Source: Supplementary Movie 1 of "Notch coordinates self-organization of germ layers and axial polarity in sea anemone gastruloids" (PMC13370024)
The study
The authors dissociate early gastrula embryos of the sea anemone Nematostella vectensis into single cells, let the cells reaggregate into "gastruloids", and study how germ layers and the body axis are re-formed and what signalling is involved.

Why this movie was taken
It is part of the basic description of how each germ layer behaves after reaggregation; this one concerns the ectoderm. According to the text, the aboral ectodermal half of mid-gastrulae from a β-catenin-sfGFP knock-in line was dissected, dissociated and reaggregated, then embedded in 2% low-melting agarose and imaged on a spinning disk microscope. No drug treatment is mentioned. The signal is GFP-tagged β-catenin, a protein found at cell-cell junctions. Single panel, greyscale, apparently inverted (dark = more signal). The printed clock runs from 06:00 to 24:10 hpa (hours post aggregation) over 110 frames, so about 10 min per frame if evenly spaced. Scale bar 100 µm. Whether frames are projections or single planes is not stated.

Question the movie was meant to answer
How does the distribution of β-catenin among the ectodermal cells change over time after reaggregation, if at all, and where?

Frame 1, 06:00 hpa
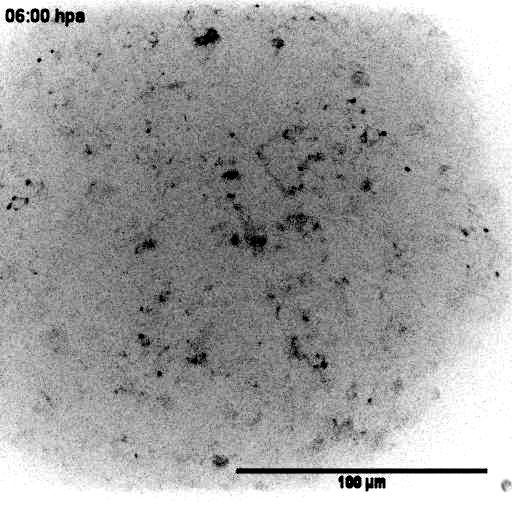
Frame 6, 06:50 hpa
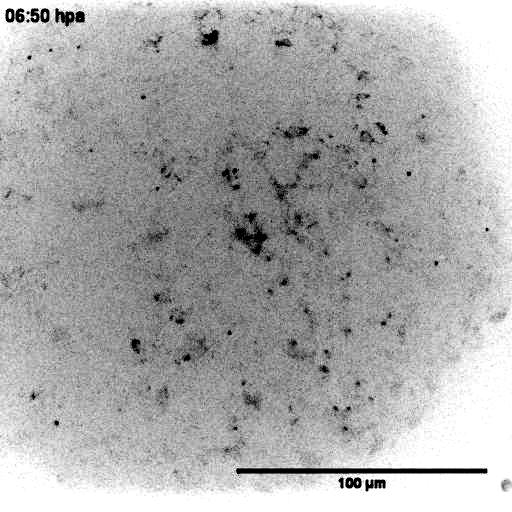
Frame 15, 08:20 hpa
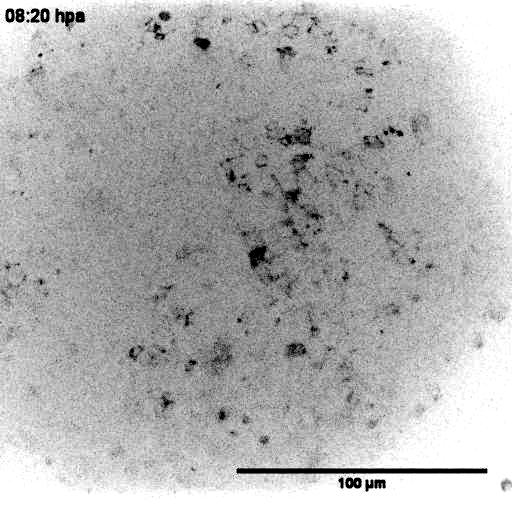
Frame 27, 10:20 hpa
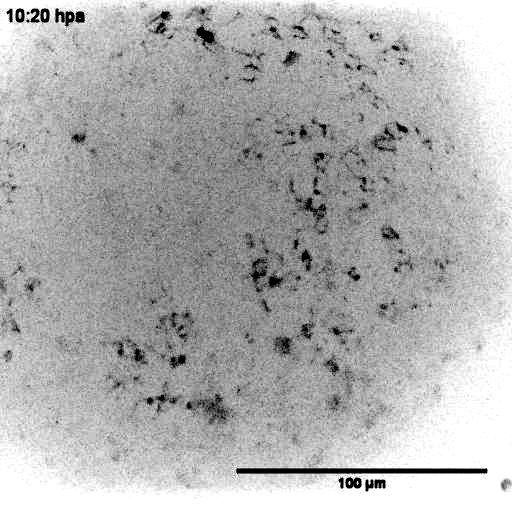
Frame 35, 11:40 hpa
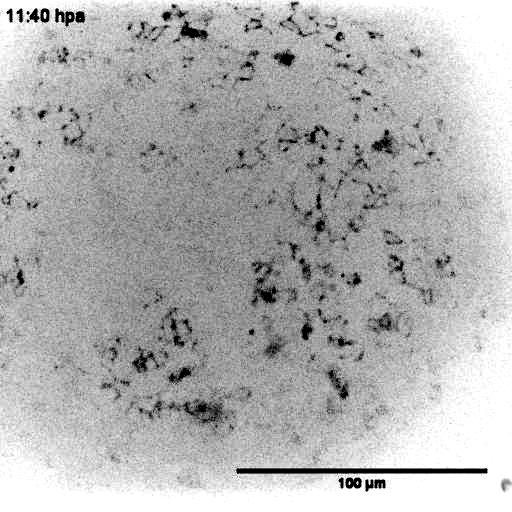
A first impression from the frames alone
The gap is partly made by loss of early foci, and much of its outline then stays nearly fixed. Seen: at 06:00–07:30 the later gap contains foci and small clumps, for example one to the left of the central cluster. These fade by about 09:00, when junction-like signal has not yet begun to rise elsewhere. Afterwards the left limit of the central cluster and the upper limit of the lower-left patch stay in roughly the same places until 24:10. The upper border mainly thickens, with little advance. Inference: a front of junction assembly spreading from seeds should move inward. A nearly fixed border fits better with a distinct cell group that dismantles its contacts, such as cells of another state or deeper cells without an apical face. It also fits a surface region that moved out of focus early and stayed there. This weakens the seeding idea in the summary.

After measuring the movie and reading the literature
Early spots vanish, then a gap partly fills
In one sea anemone cell ball rebuilding its skin, a patch loses its first β-catenin spots between about 6 and 9 hours, stays nearly empty for hours, and then fills by about two thirds while its core stays empty; the movie does not show why the spots go.

What would decide the cause, a z-series and a cell marker, is missing, so only places in one image sequence of one aggregate can be compared.

When dissociated ectoderm re-forms a skin, β-catenin collects at new contacts. The first reader saw that a centre-left gap began with spots that vanished. That is right. Signal in the central gap fell from 2.75% of its area in frames 1-8 to 0.18% in 17-24, at 4 of 4 thresholds, while outside it went from 5.67 to 7.06%. The named clump travelled about 21 µm as it faded. Such loss was also seen in 18 of 65 signal-bearing tiles outside the gap.

The claim of a nearly fixed outline holds for 1 of 3 borders, that of the lower-left patch. The upper network grew downward: the band at y 210-230 px rose from 0.9% to 27.4%. The left edge of the central cluster withdrew, then returned. Free area in a box over the gap fell by about two thirds, from 5556 to 1819 µm2. Filling was incomplete: a core of about 1660 µm2 was still at 0.53% at the end, and the first site of the central cluster emptied from 34.9% to 0.5% and stayed so.

Does early loss predict later absence? Only weakly. Over 12 grid and threshold choices, tiles that lost foci always ended above tiles that never had any (significant in 7) and always below tiles that kept them (significant in 5). Inside the gap, lost and never-marked tiles ended alike (0.090 and 0.085). Tiles are correlated and cells move through them. Of 12 new persistent patches in the gap away from earlier signal, 7 arose more than 5 µm off and 2 more than 10 µm, so growth near older signal dominates, with a few separate starts.

Unstable or moving early contacts followed by partial late assembly fit best, at about 60%. A distinct non-epithelial group, perhaps only in the core, stays possible at 20%, and persistent loss of focus at 15%. The movie does not settle them; the reader's inference is neither shown nor excluded. A simple inward front as the only process is disfavoured.

The paper describes islands expanding to near completion by one day. Its Fig. 3B'-F' is cut from the upper gap and already pictures foci, emptiness, then mesh, without comment. A reviewer asked for z-stacks. The other two movies lack this channel. Mouse gastruloids lose E-cadherin contacts regionally, but from a continuous network.

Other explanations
(1) A distinct cell group that takes apart its contacts and stays non-epithelial: about 20%, more plausible for the residual core than for the whole gap. For: about 1660 µm2 stays at 0.5% and the starting place of the central cluster empties for good; lost tiles end lower than kept ones. Against: much of the gap gains network, outside-gap lost tiles regain it (0.251, n=13), the input was aboral ectoderm, though contaminating inner-layer cells cannot be excluded. (2) A surface region out of focus throughout: about 15%. For: plane or projection unstated, late polygons in the gap look faint, the core never fills. Against: new contacts do appear in the gap at the same plane and haze there matches the central network at the start (125.9 and 125.6) and is close at frame 100 (83 and 89). (3) Purely a continuous inward front from seeds: about 5%. For: the upper border advances, and most new gap signal lies near older signal. Against: the right border first retreats, the lower is static, a few starts are separate. (4) Bleaching or display scaling: unlikely, since signal outside holds or rises while the gap loses and haze falls equally in both over frames 1-19.

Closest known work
Nearest: PMC13370024 (source, opened in passages): same movie, Fig. 3B'-F' pictures loss and refilling of the upper gap; left as new are the measurement, the retreat of the central cluster edge, and the residual core. PMC9033300 (opened in passages): mouse gastruloids lose E-cadherin contacts in parts, leaving islands; same is regional contact loss in an aggregate, different is a continuous starting network and a fate change. PMC6067901 (opened in passages): Nematostella snail genes drive loss of β-catenin junctions in endomesoderm; a possible mechanism for rival 1, in embryos and not in ectodermal reaggregates. PMC5735930 (abstract only): Clytia wound gaps close from their borders. Kirillova et al. 2018 was not found or read.

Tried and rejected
My first claim that lost tiles end like kept ones (0.189 against 0.223) was one grid; 12 choices show a consistent deficit, significant in 5, so it is withdrawn. My first count of separate starts (15 of 29 tracked foci over 10 µm from an older tracked focus) is replaced by distance to any earlier signal: 2 of 12 over 10 µm, 7 of 12 over 5 µm; this set already excludes patches within 2.4 µm, and the last one (frame 105) had no persistence check. My guess that late-empty areas outside the gap lie at the edge: several touch the edge of the measured area, but small ones do not, and the second largest of the remaining interior patches is the emptied cluster site. Automatic border positions in a check: rejected, columns hit window limits. Blur test: indecisive. Focus survival to frame 20: gap 1 of 8, outside 27 of 93; too few, tracks break.

